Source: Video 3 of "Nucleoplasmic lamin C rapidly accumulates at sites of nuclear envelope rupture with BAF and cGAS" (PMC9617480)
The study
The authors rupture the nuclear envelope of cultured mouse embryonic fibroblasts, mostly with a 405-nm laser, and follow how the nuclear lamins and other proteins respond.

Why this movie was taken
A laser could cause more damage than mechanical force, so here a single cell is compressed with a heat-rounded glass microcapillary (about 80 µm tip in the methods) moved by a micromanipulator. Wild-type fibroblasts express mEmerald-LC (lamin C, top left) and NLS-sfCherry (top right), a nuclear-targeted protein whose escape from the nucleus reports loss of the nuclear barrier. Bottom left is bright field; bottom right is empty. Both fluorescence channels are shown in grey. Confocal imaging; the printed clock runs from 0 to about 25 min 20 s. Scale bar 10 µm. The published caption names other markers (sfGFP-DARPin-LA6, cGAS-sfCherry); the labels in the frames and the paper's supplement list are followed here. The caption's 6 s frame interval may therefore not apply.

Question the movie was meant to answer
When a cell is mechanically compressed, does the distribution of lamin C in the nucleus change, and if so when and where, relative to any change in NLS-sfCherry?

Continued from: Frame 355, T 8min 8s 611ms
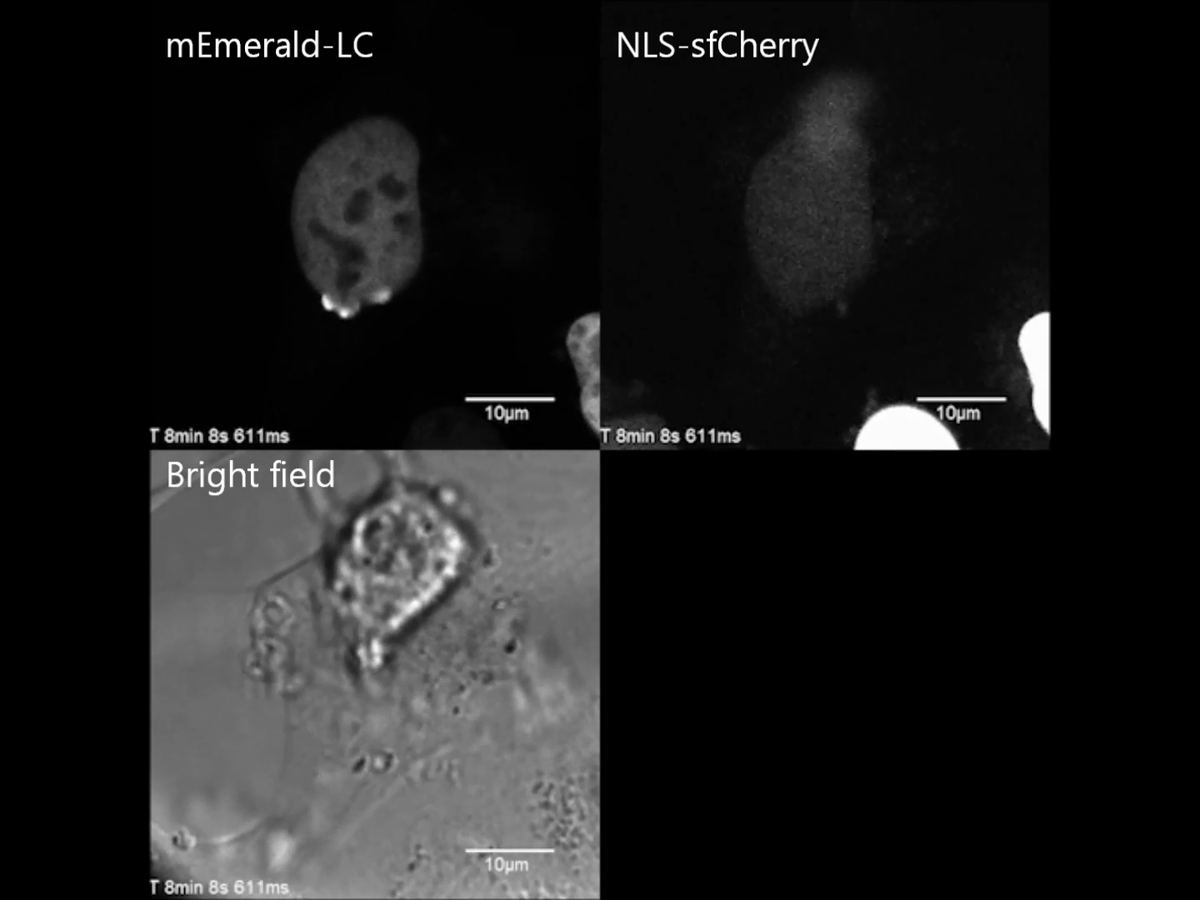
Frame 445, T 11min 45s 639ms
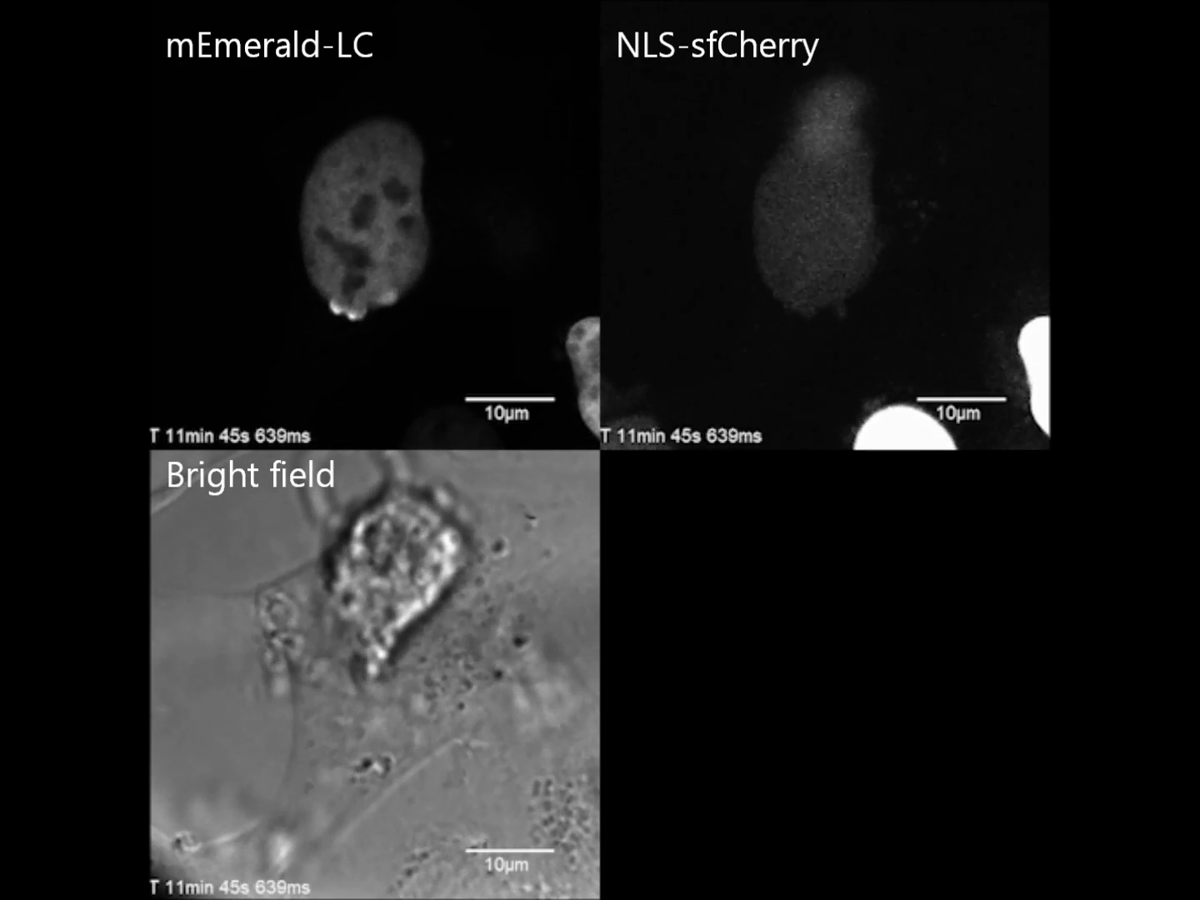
The nucleus completes a partial recovery and then holds it. NLS-sfCherry inside creeps up until about 10 min and then stays level, while the remaining cytoplasmic haze fades to near background, so the boundary becomes much clearer over these 3.5 min. With an open tear this contrast should dissipate, so the barrier is probably at least partly resealed. The weak nuclear signal, only about half the starting level, may reflect how little reporter is left to import, with bleaching offsetting gains, rather than a continuing leak; the movie cannot separate these.

Lamin C keeps declining at the lesion and the deposit halves again: the clustered foci become smaller and dimmer and the separate focus fades into the rim, all still at the damaged pole. The nucleoplasm and the neighbouring nucleus do not decline with it, so bleaching alone explains this poorly. Bound lamin C is probably exchanging away or being remodelled as the lesion matures, although slight nuclear drift could alter the section. Granules around the nucleus still rearrange, consistent with a living cell.

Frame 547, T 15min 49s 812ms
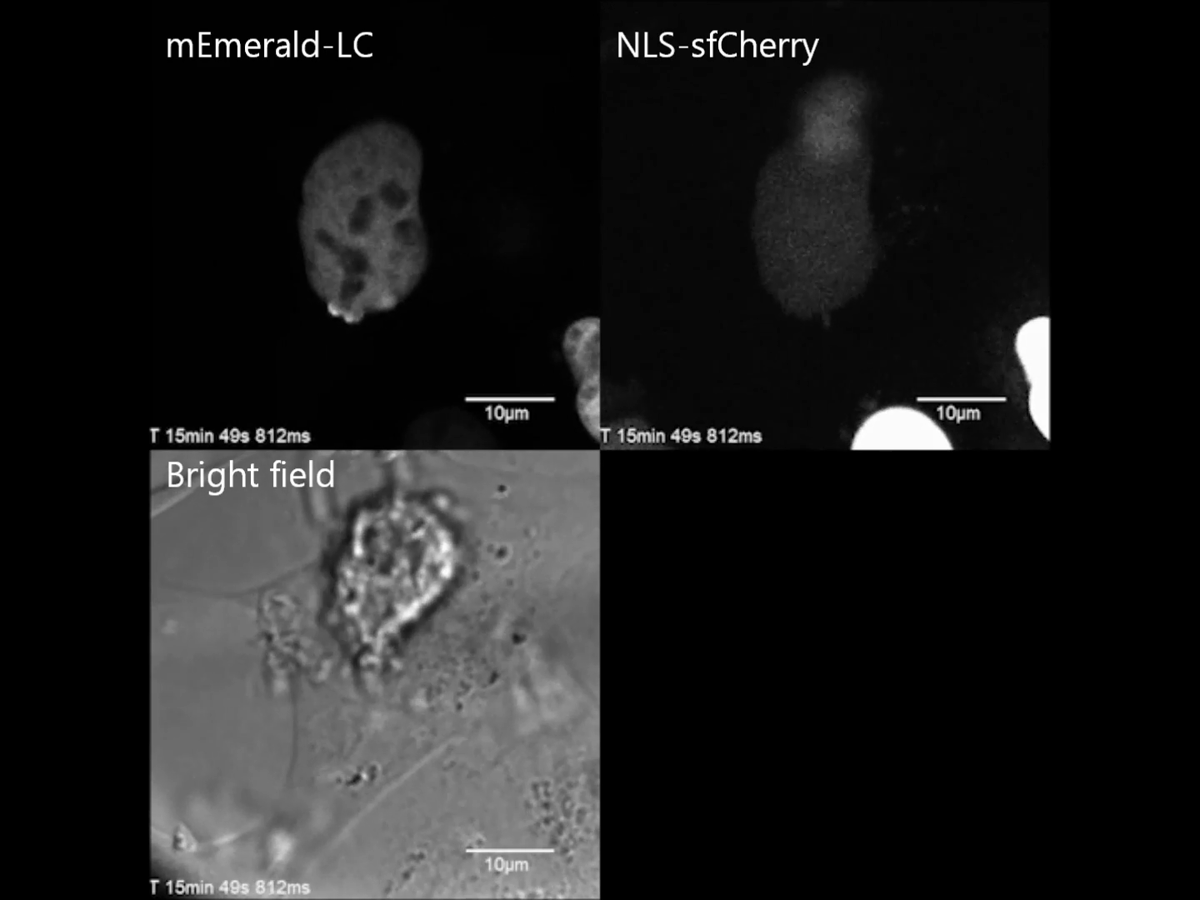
The nucleus keeps its modest NLS-sfCherry contrast for another four minutes but does not rebuild it. The nuclear signal drifts slightly down while its boundary with the very dark cytoplasm stays clear. Since an open tear should have equalised the two, the barrier is probably largely sealed, with little reporter left to import and some bleaching.

Lamin C continues its slow decline at the lesion: the clustered foci are smaller and dimmer, and the separate focus is now only a faint thickening of the rim. A remnant persists at the damaged pole, so release or remodelling is incomplete.

The small NLS-sfCherry-positive bud that sat at this pole before compression is still there, now drawn out as a thin spur near the weak stretch between the lamin C deposits. Because it predates the rupture, it is not a product of the healing envelope. It has no matching lamin C, so it may be a small lamin-poor herniation or a reporter-positive granule against the nucleus; one plane cannot tell which.

The extension is now as bright as before or brighter, with a sharper border against the nucleus, while the refractile body's tapered end has retracted. Overlying or separate material therefore remains likelier than a connected herniation.

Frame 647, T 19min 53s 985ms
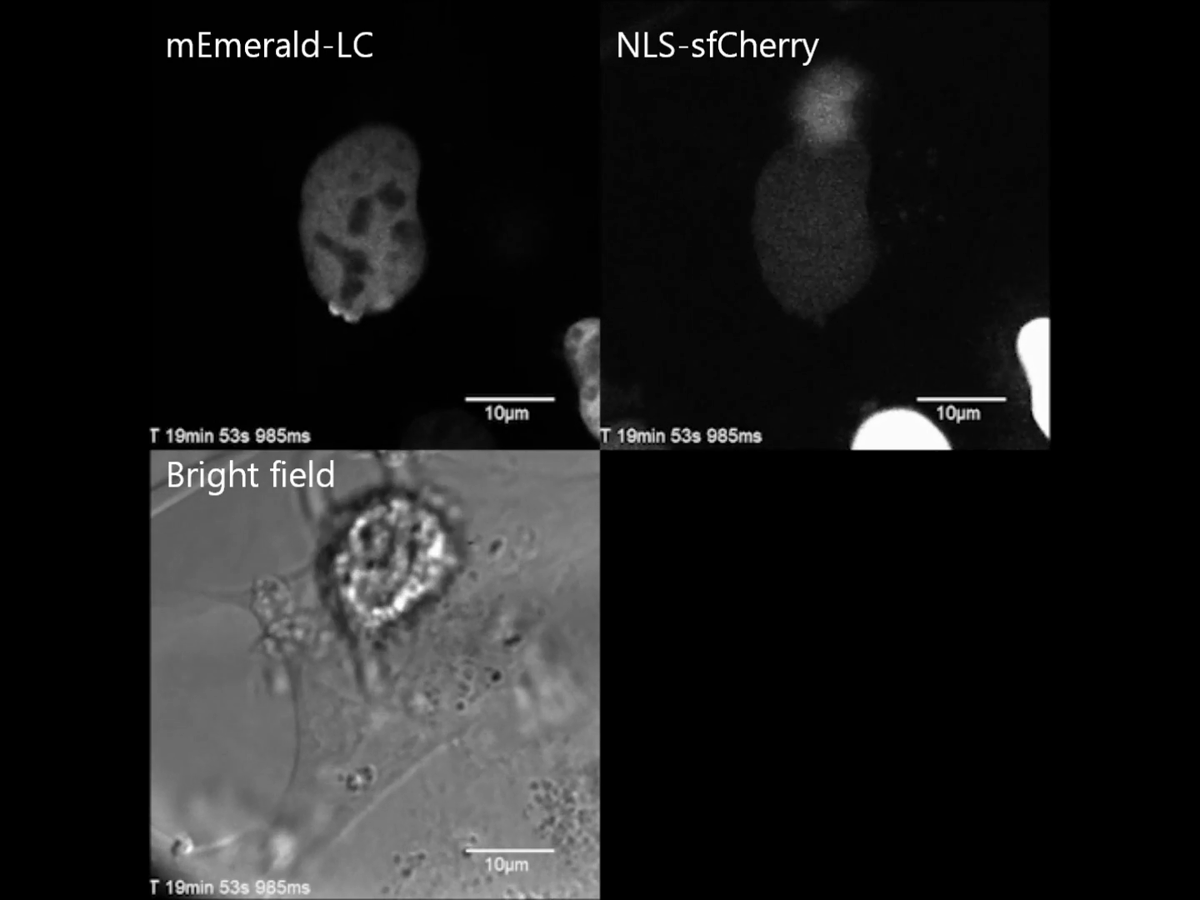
The damaged nucleus has settled into a near-steady state. Its outline, nucleolar gaps and modest NLS-sfCherry contrast hardly change over four minutes, so the barrier is probably still largely sealed, without rebuilding the original nuclear signal. Lamin C at the lesion declines a little further and levels off by about 18 min: a compact cluster and a faint second thickening persist at the same pole. This remnant may be stably bound or exchanging in balance with the nucleoplasm, which a steady signal cannot distinguish.

The NLS-sfCherry-positive spur varies in length and ends as a short, blunt tip, so it shows no progressive herniation at the old lesion.

The refractile body keeps withdrawing its tapered end and rounding up, leaving thin strands that may be retraction fibres. The extension shifts away from the nucleus with it, becomes more compact and brightens by about a third, while the nucleus stays put and dims slightly. This opposite change makes a shared reporter pool unlikely. The extension therefore most likely belongs to this body, probably an overlying rounded cell or fragment carrying reporter, rather than to the ruptured nucleus.

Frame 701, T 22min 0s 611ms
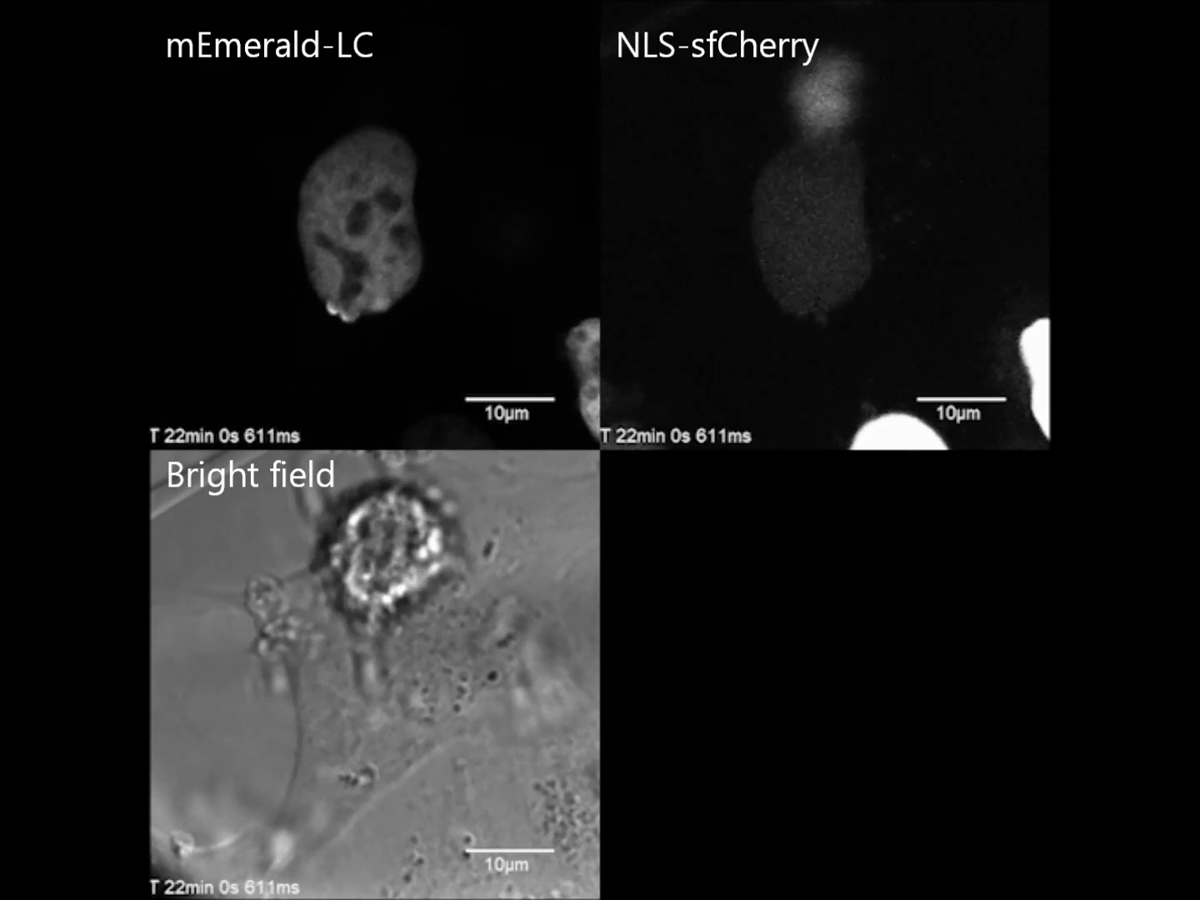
The ruptured nucleus holds its near-steady state for another two minutes. Its outline and nucleolar gaps stay almost the same, and the faint NLS-sfCherry contrast with the dark cytoplasm persists without rising. The barrier is therefore probably still largely sealed, with import roughly balancing any residual leak and little reporter left to recover.

Lamin C also stays in place at the damaged pole, as the same compact cluster and weaker second thickening, with no clear further loss. The fast phase of recruitment and the slower decline have given way to a long-lived local remnant, well after nuclear retention partly returned. The NLS-sfCherry spur remains short and blunt.

The refractile body alternates between tapered and rounder forms before ending rounder, so its rounding is not the steady withdrawal I described; this probably reflects cortical contractility. The extension becomes rounder and shifts farther from the stationary nucleus, again fitting material inside that body.

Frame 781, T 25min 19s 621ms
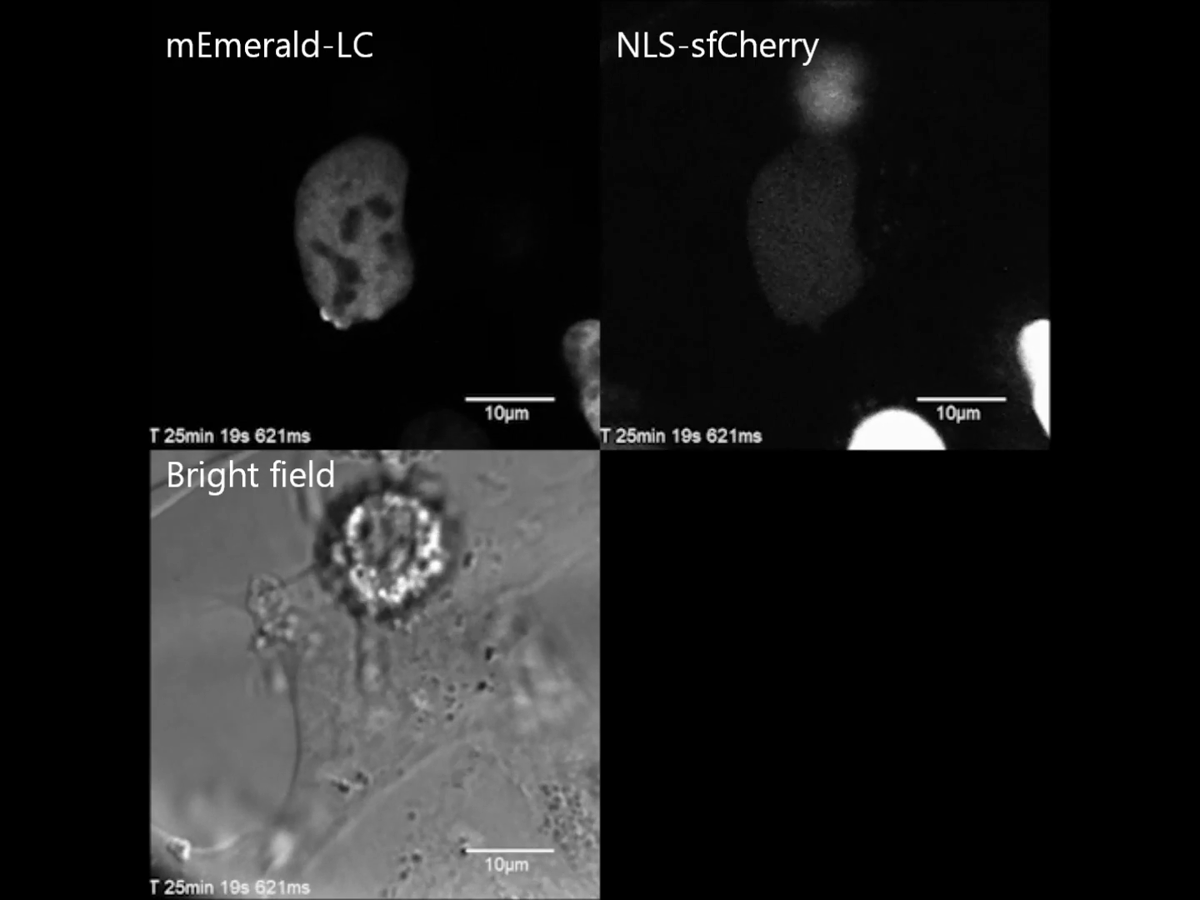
The ruptured nucleus ends the movie with a largely stable but incompletely restored barrier. NLS-sfCherry remains faintly above the dark cytoplasm without rising, so slow import of scarce reporter probably balances residual leak and bleaching. The nucleus narrows by about 5% and its side indentation deepens gradually, perhaps under renewed cytoskeletal pulling, and no new leak or lamin C focus appears. It also moves about 1 µm while the NLS-sfCherry extension moves the other way with the rounded refractile body, leaving a gap, so the two are almost certainly separate.

Lamin C at the lesion persists almost unchanged as a small cluster, with the second thickening hard to tell from the rim. The nucleoplasm around it brightens slightly as the nucleus narrows, probably because its contents are concentrated, which makes the remnant stand out less without clear further loss.

Overall, compression made diffuse lamin C accumulate locally at the damaged pole as NLS-sfCherry escaped; their order within the first 9 s is unresolved. Partial retention returned minutes later, as the deposit declined. This timing fits a role in repair but cannot prove one.

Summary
The nuclear envelope keeps imported NLS-sfCherry inside, and the lamina beneath it resists force. At 0 s lamin C was diffuse in the nucleoplasm and the reporter was nuclear. By 9 s compression had broken the barrier: NLS-sfCherry spread into the cytoplasm from one pole, where small lamin C spots appeared and a little lamin C leaked. The spots grew as the nucleoplasm dimmed by about a quarter, probably because mobile lamin C was captured at the lesion and some leaked. The deposit peaked at about 3.5–4 min as a merged cluster plus a separate focus. The reporter's nuclear-to-cytoplasmic ratio was lowest at about 3 min. Its nuclear signal stopped falling at about 5.5 min and rose slightly to about 10 min, while the cytoplasmic signal cleared. Import therefore probably outpaced leakage through an at least partly resealed envelope, although nuclear signal recovered to only about half its starting level. The lamin C deposit declined from about 4 min and levelled off by about 18 min, leaving a small remnant at 25 min.

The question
Yes: lamin C changes from diffuse to locally concentrated, at the pole from which NLS-sfCherry leaks. The movie answers "whether" and "where" clearly for this cell (0 s against 18 s and 4 min); the partly visible neighbouring nucleus forms no comparable foci. "When" is answered partly. Leakage and the first spots both appear between 0 and 9 s, so their order is unresolved, but most accumulation follows rupture. Retention improves only minutes later, while lamin C declines (8, 12 and 16 min). One cell, one optical plane and possible bleaching of the reporter limit this, and the movie cannot show that lamin C causes repair or that laser and mechanical responses are equivalent.

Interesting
1. Lamin C stops accumulating at about the time retention begins to return: the deposit peaks at 3.5–4 min and the nuclear reporter signal rises from about 5.5 min. Sealing may remove the exposed binding sites, lamin C may stabilise the lesion first, or the two may only coincide. The order is clear, its cause is not. Imaging lamin C, an ESCRT-III subunit and an import reporter together, with and without lamin C, would test this.

2. The lesion first gains two flanking foci, then a middle focus that catches up by about 3.5 min, with a weak stretch left beside it. Binding sites may be richest at the tear margins, or one plane may be cutting an irregular patch. I am moderately sure of the pattern. Fast z-stacks with labelled BAF and DNA would test it.

3. The lamin C nucleoplasm dims as the deposit grows, then brightens gradually from about 5 min to the end while the deposit shrinks and cytoplasmic lamin C clears. Total lamin C in the nuclear section stays nearly constant over that time, which fits return to the mobile pool. The nuclear section also shrinks by about an eighth, so concentration or refocusing could explain part of it, especially late; confidence is modest. Photoconverting lamin C at the lesion and following it in three dimensions would test it.

